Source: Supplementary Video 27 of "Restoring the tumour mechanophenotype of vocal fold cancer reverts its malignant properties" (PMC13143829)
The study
The authors compare patient-derived vocal fold cancer cell lines from an early (T1, mobile vocal fold) and an advanced (T3, immobile vocal fold) tumour with non-cancerous human keratinocytes (HaCaT), asking how adhesion receptors and mechanics affect cell behaviour.

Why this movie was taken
It is one of a set in which monolayers of each line receive control IgG or integrin-blocking antibodies and their motion is measured by particle image velocimetry. Here T1 cells (UT-SCC-11, human glottic laryngeal cancer) form a monolayer on plastic coated with collagen I and fibronectin. The medium contains antibodies blocking integrin α3 (P1B5) and integrin α6 (P5G10), 10 µg/ml; both integrins are laminin receptors. Single panel, label-free transmitted-light greyscale images with no fluorescent marker. Incucyte S3, ×20, one image every 10 min for about 24 h; the clock is at lower right. No scale bar is visible.

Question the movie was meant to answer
How do cells in a T1 monolayer move over a day with integrins α3 and α6 blocked, and how, if at all, is the motion of different cells related?

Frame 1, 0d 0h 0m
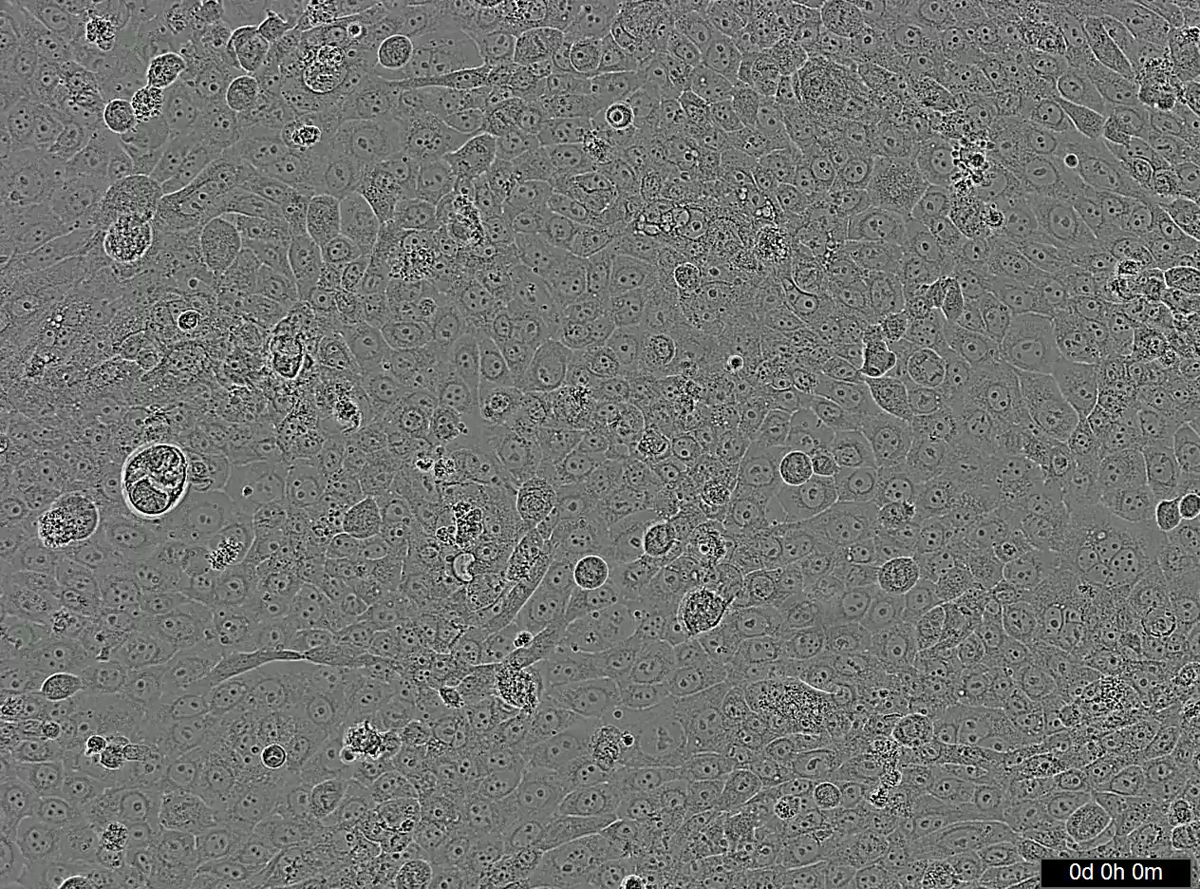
These T1 cancer cells form a confluent epithelial sheet whose movement depends on two kinds of attachment. Cadherin junctions, linked to actomyosin, pass force between neighbours, while integrins grip the matrix below. Keratinocyte-type cells usually deposit their own laminin-332 and hold it through α3β1, which supports adhesion and migration, and α6β4, which builds stable hemidesmosomes. With both α subunits blocked, the cells should still be able to grip the collagen and fibronectin coating through other integrins, such as α2β1 and α5β1. The experiment therefore asks whether laminin attachment pins the cells, drives them or alters how far motion is shared between neighbours.

At the start, the sheet is closed: flat polygonal cells with clear nuclei and nucleoli meet edge to edge, with no obvious free margin to migrate into, so any movement must involve neighbours making room or being carried along. The cells are uneven, ranging from small, packed cells to broad, spread ones, with a few stretched into spindles. Round, refractile cells are scattered over the sheet; some may be in mitosis, while granular, clumped ones are probably dying or loosely attached. One large round body encloses distinct compartments, perhaps a cell-in-cell structure or a vacuolated cell. The blocked sheet clearly remains attached and continuous, but one frame cannot reveal its motion.

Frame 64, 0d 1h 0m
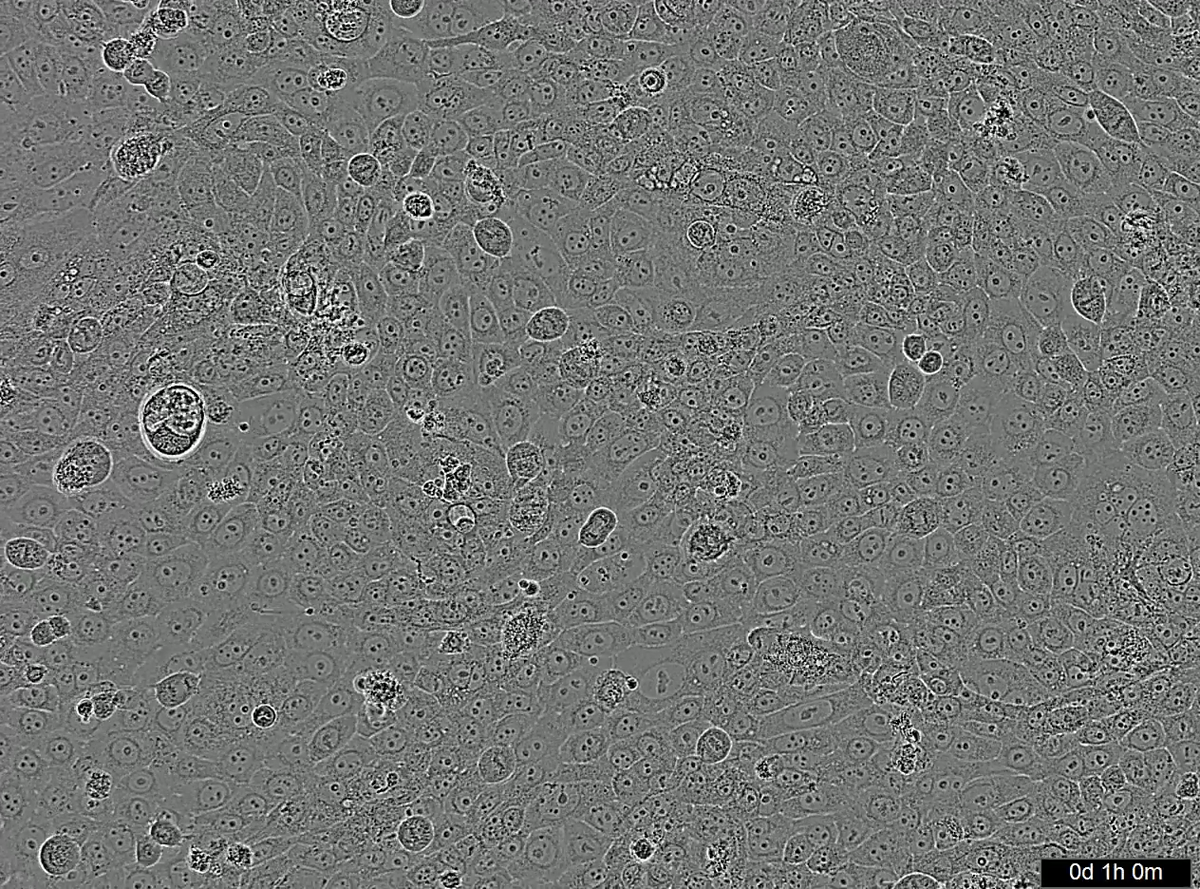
The integrin-blocked sheet is not pinned: it flows as a linked layer, with cells across the field travelling the same general way, up and slightly right, by roughly one cell width in the hour. Neighbours mostly keep their order, and loosely attached granular cells ride along. Progress is steady, and displacement differs between regions, so a uniform stage shift alone would not explain it. Cadherin junctions probably share the pull while remaining integrins supply traction on collagen and fibronectin. Without the IgG control, this cannot be credited to the antibodies.

The sheet also renews itself as it moves. At least two rounded cells split into adjoining daughters, confirming mitosis for some of the refractile cells, while an earlier pair flattens back into the layer. Near the left side, a cluster of vesicles erupts between 40 and 50 min, probably a cell blebbing and dying, yet no lasting gap opens around it.

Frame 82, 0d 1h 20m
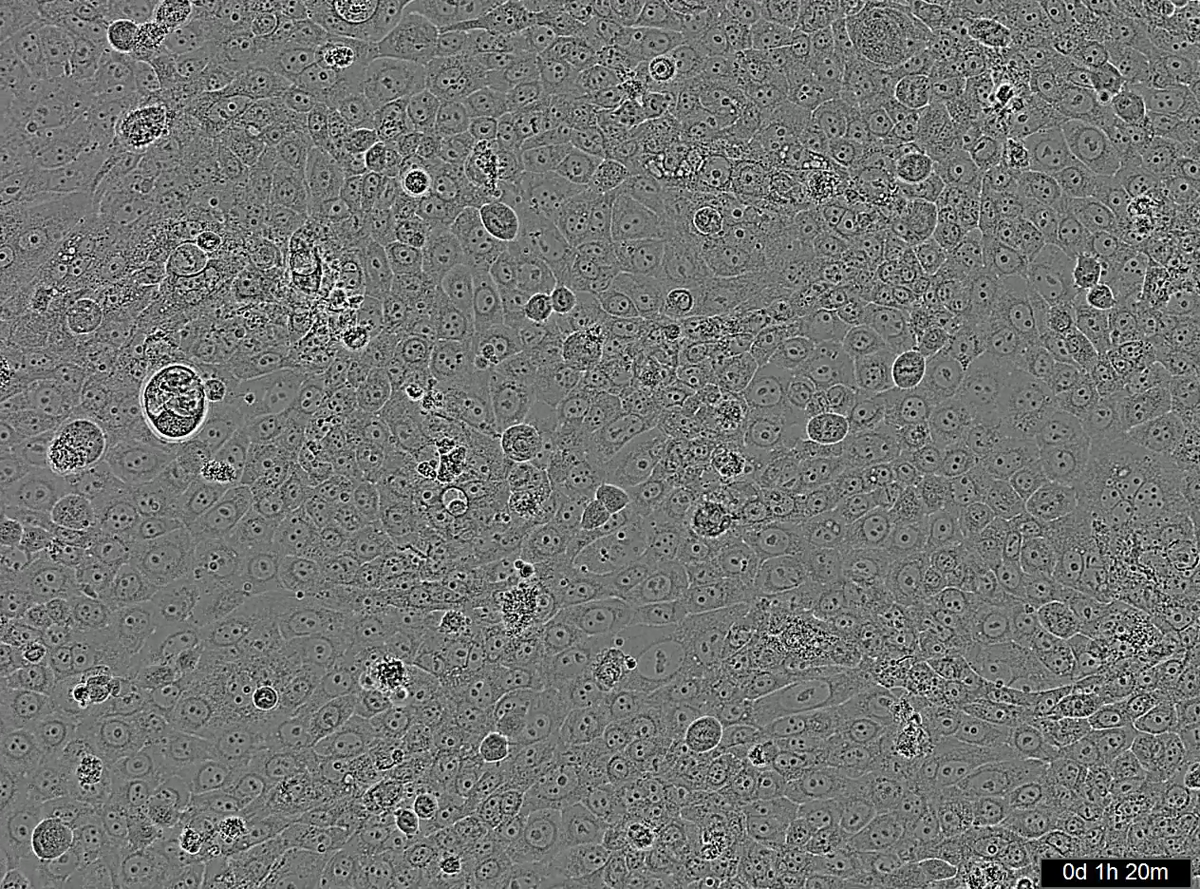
The sheet keeps flowing at about the same pace, roughly a third of a cell width in 20 minutes, but its parts no longer head exactly the same way. Cells in the upper part drift up and right, while several lower down drift up and left, so the stream fans out slightly as neighbours keep their order. This fits force passed through junctions over many cells, with local traction steering each region; a stage shift could add to the shared upward part but not the divergence.

The layer also divides while it moves: at least four rounded cells split into paired daughters, and the earlier pair near the middle-right flattens back in. Rounding usually weakens matrix grip, yet these cells travel with their neighbours, probably held by remaining junctions and residual adhesions. The vesicle cluster on the left peaks, then partly subsides by 1 h 20 min with no gap opening, consistent with a dying cell whose place is kept closed by its neighbours.

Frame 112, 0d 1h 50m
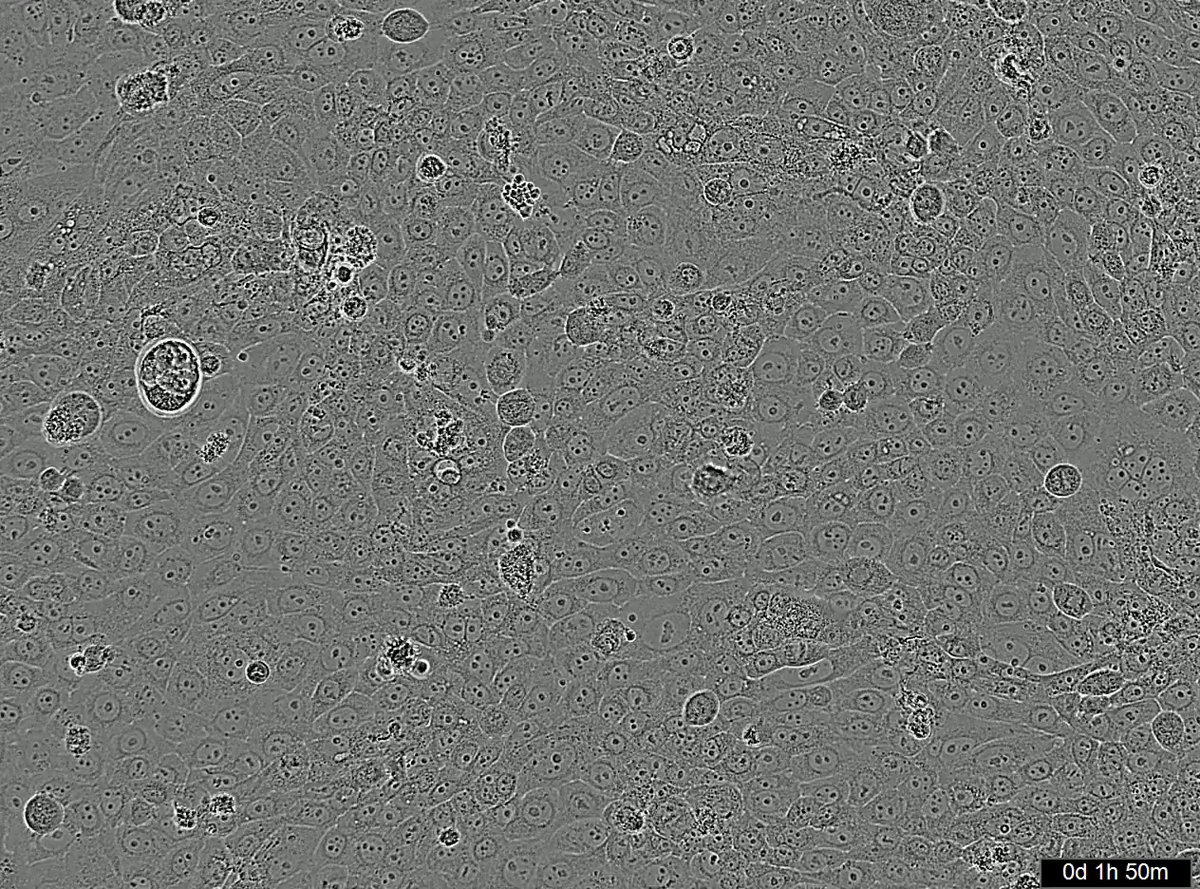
The linked sheet keeps moving without slowing. Most cells advance upward by roughly half a cell width in 30 minutes, and neighbours still largely keep their order. The fan now looks more left-to-right than top-to-bottom, refining my earlier note: cells on the left and lower left veer slightly left, while those in the upper middle and on the right veer right. Such gradual changes in heading suggest force shared through junctions across many cells, though what sets the heading is unseen.

Mitosis continues inside the moving layer. At least four rounded cells divide, several earlier daughter pairs flatten back in, and other cells newly round up. Rounding and spreading probably add local pushes and pulls, but the stream absorbs them without opening gaps.

One smooth oval cell in the upper middle breaks into a cluster of blebs, probably dying, and the left-hand vesicle cluster erupts again by 1 h 40 min, perhaps a second death. The large compartmented body rearranges its contents while its outline holds.

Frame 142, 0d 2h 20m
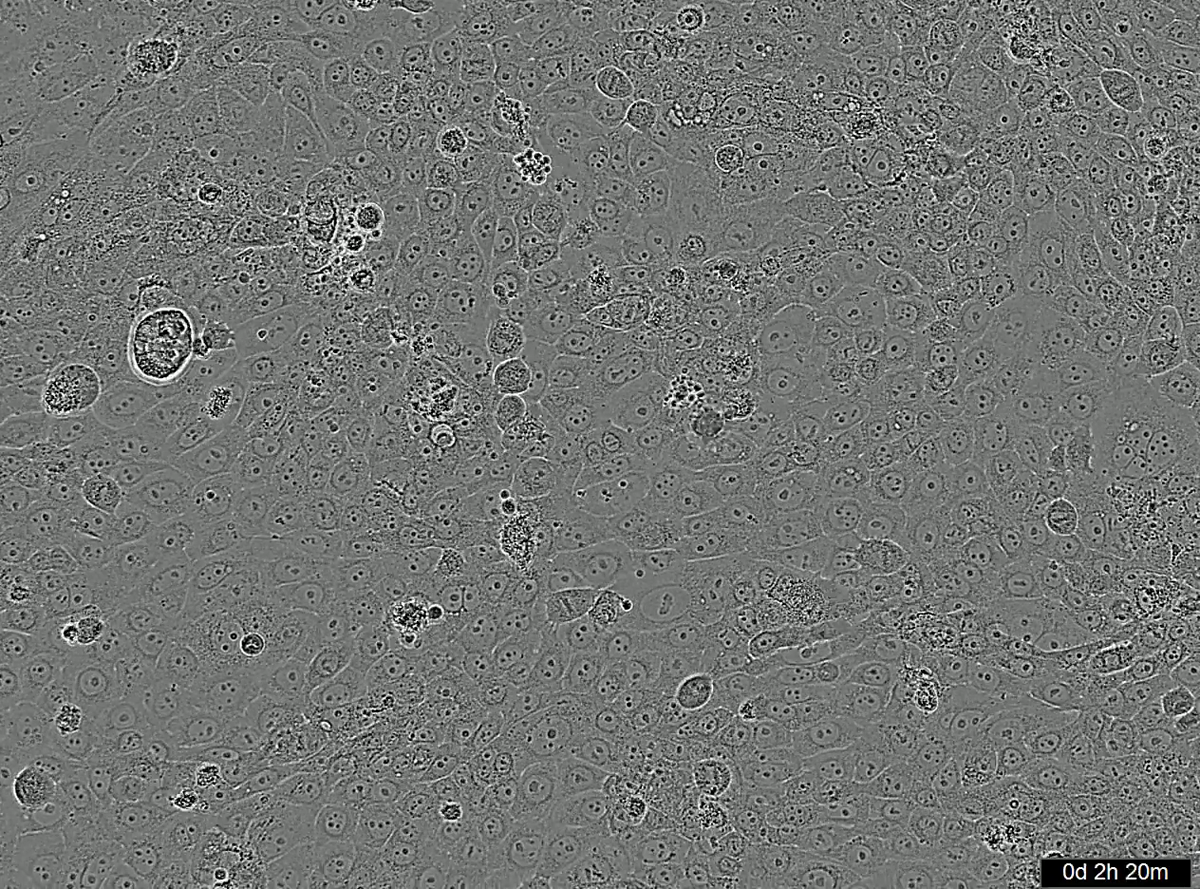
The sheet keeps flowing upward as one layer, by about half a cell width in 30 minutes, but regions now differ in speed as well as heading. Cells in the upper-middle and left-middle travel about a quarter to a third farther than those at lower right, with the extremes differing by about one and a half times, while the left edge still veers left and the upper middle right. Neighbours keep their order, so junctions probably tolerate slight stretching or slow rearrangement while spreading the pull over many cells.

Division continues within this flow. A rounded cell at the right divides by 2 h 10 min as its neighbour rounds up beside the daughters; other cells round up at upper right and left, and earlier pairs flatten.

The left-hand vesicle cluster shrinks to a small sphere, and a fresh cluster of blebs appears mid-field, probably from another dying cell. Beside the compartmented body a pale swelling bulges out and turns ragged between 2 h 10 and 2 h 20 min; it could be a cell collapsing or one spreading again. No lasting gap opens, consistent with neighbours keeping the sheet sealed.

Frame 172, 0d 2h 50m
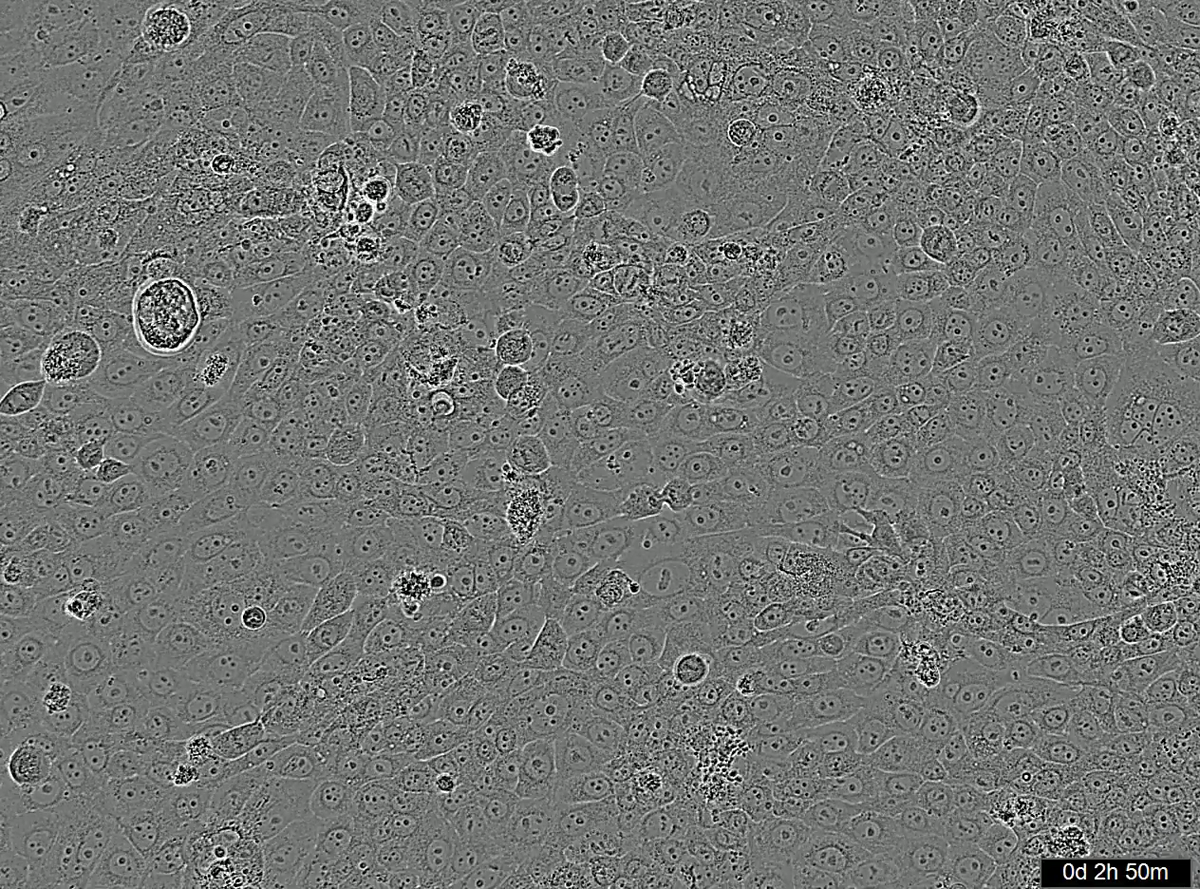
The blocked sheet keeps travelling as one linked layer, again about half a cell width in 30 minutes, with the left and upper parts still outpacing the lower right. The left-to-right fan persists: cells at the left edge and lower left lean slightly left, those on the right lean right, and the upper cells lean right almost everywhere. Such gradual steering is what force sharing between neighbours would give, though what sets the heading remains unseen.

Division and death remain local. A rounded cell near the left side becomes two daughters by 2 h 50 min, one at lower right also gives a pair, and others round up within the stream. Low in the middle, a broad patch of granules spreads between 2 h 40 and 2 h 50 min, probably from a lysing cell, yet no lasting gap opens.

The ragged swelling beside the compartmented body flattens and pales in place, as a surviving cell respreading would.

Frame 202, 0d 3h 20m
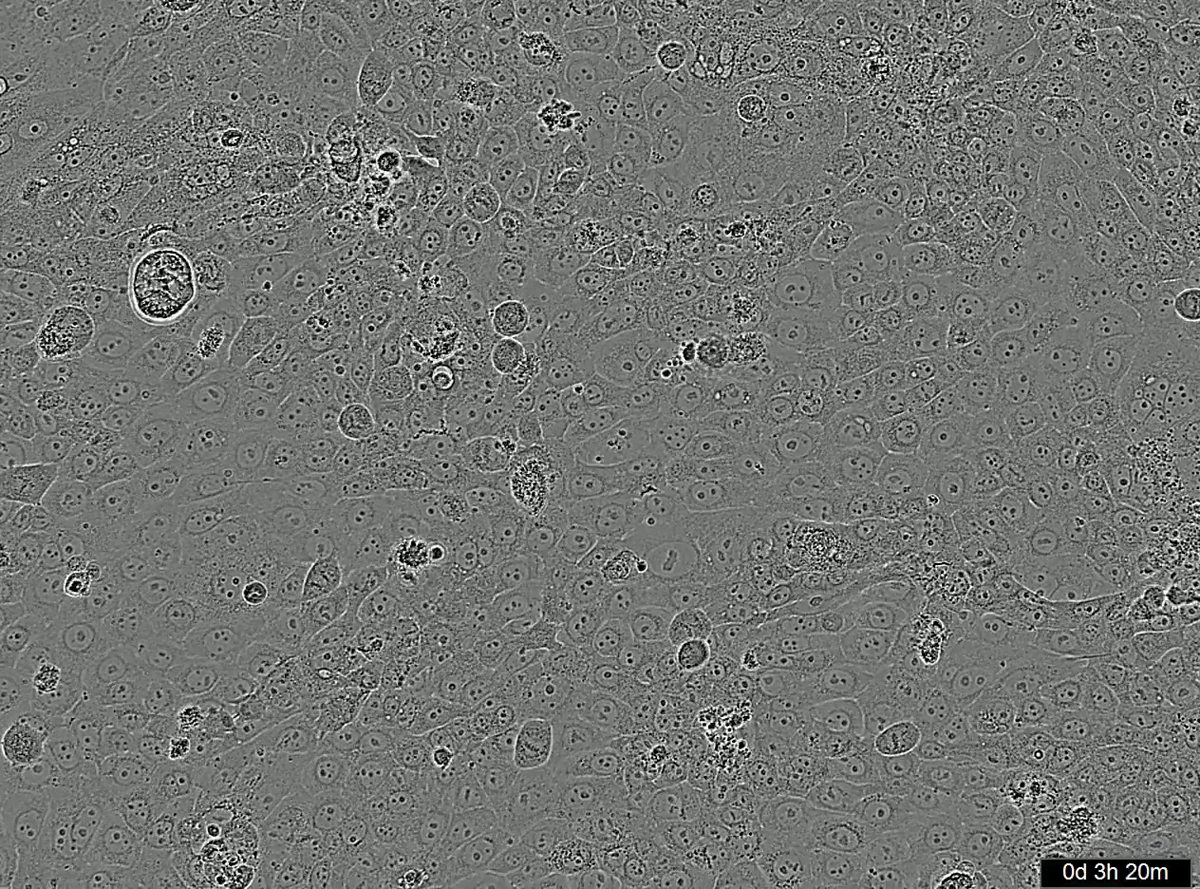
The blocked sheet keeps flowing upward as one linked layer, still about half a cell width in 30 minutes, with left and central cells outpacing many at lower right. The upper-middle cells lean clearly right while those along the left edge lean slightly left, so the left-to-right fan holds. Regional steering probably depends on how cells share force, and it does not break the common flow.

Division proceeds within it. An oval cell in the upper middle splits by 3 h 0 min, and one just above the large granular body acquires a new boundary across it by 3 h 10 min. Several others round up, including cells left of centre and low in the field. Angular, dark cells near the centre flatten within the half hour, probably daughters regaining matrix contact.

The patch of granules from the lysed cell compacts and rides along as the surrounding cells stay joined, so local death still does not interrupt transport.

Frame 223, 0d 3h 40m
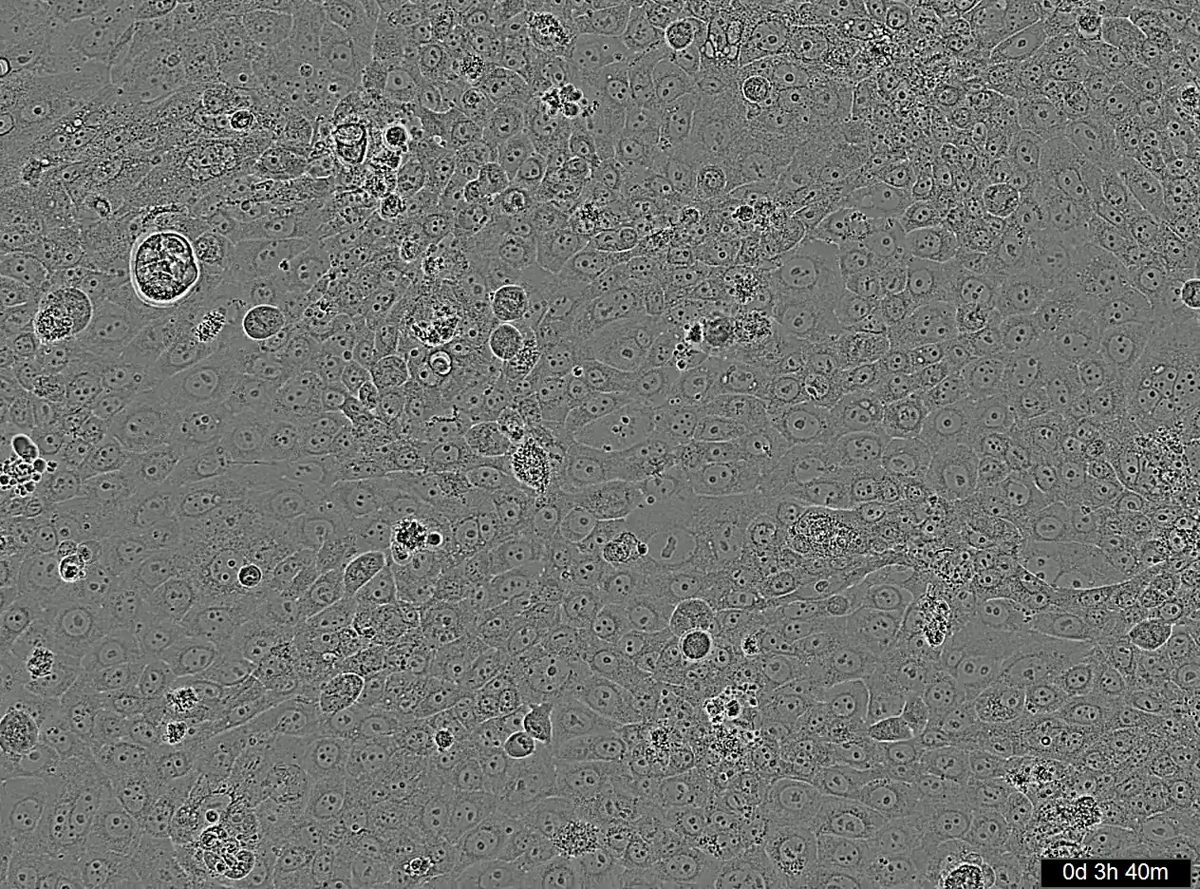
The blocked sheet keeps flowing upward, by about a third of a cell width in 20 minutes. Cells on the left and in the upper middle still outpace several near the lower middle and right edge. Upper-middle cells lean right and lower-left cells lean left, so the fan persists and force is probably still shared across many cells.

Division proceeds inside this flow. Two oval cells low in the field, each with a banded interior suggesting late mitosis, divide: the right one by 3 h 30 min, the middle one by 3 h 40 min. A round cell left of centre gives way to small angular cells, probably its daughters. Nearby, a spread cell draws in to an oval and then a smooth sphere, most likely rounding for mitosis.

At the left edge, an angular, contracted cell gives way to a cluster of blebs within 10 minutes, and some swell by 3 h 40 min. This resembles apoptosis, and no gap opens around it.

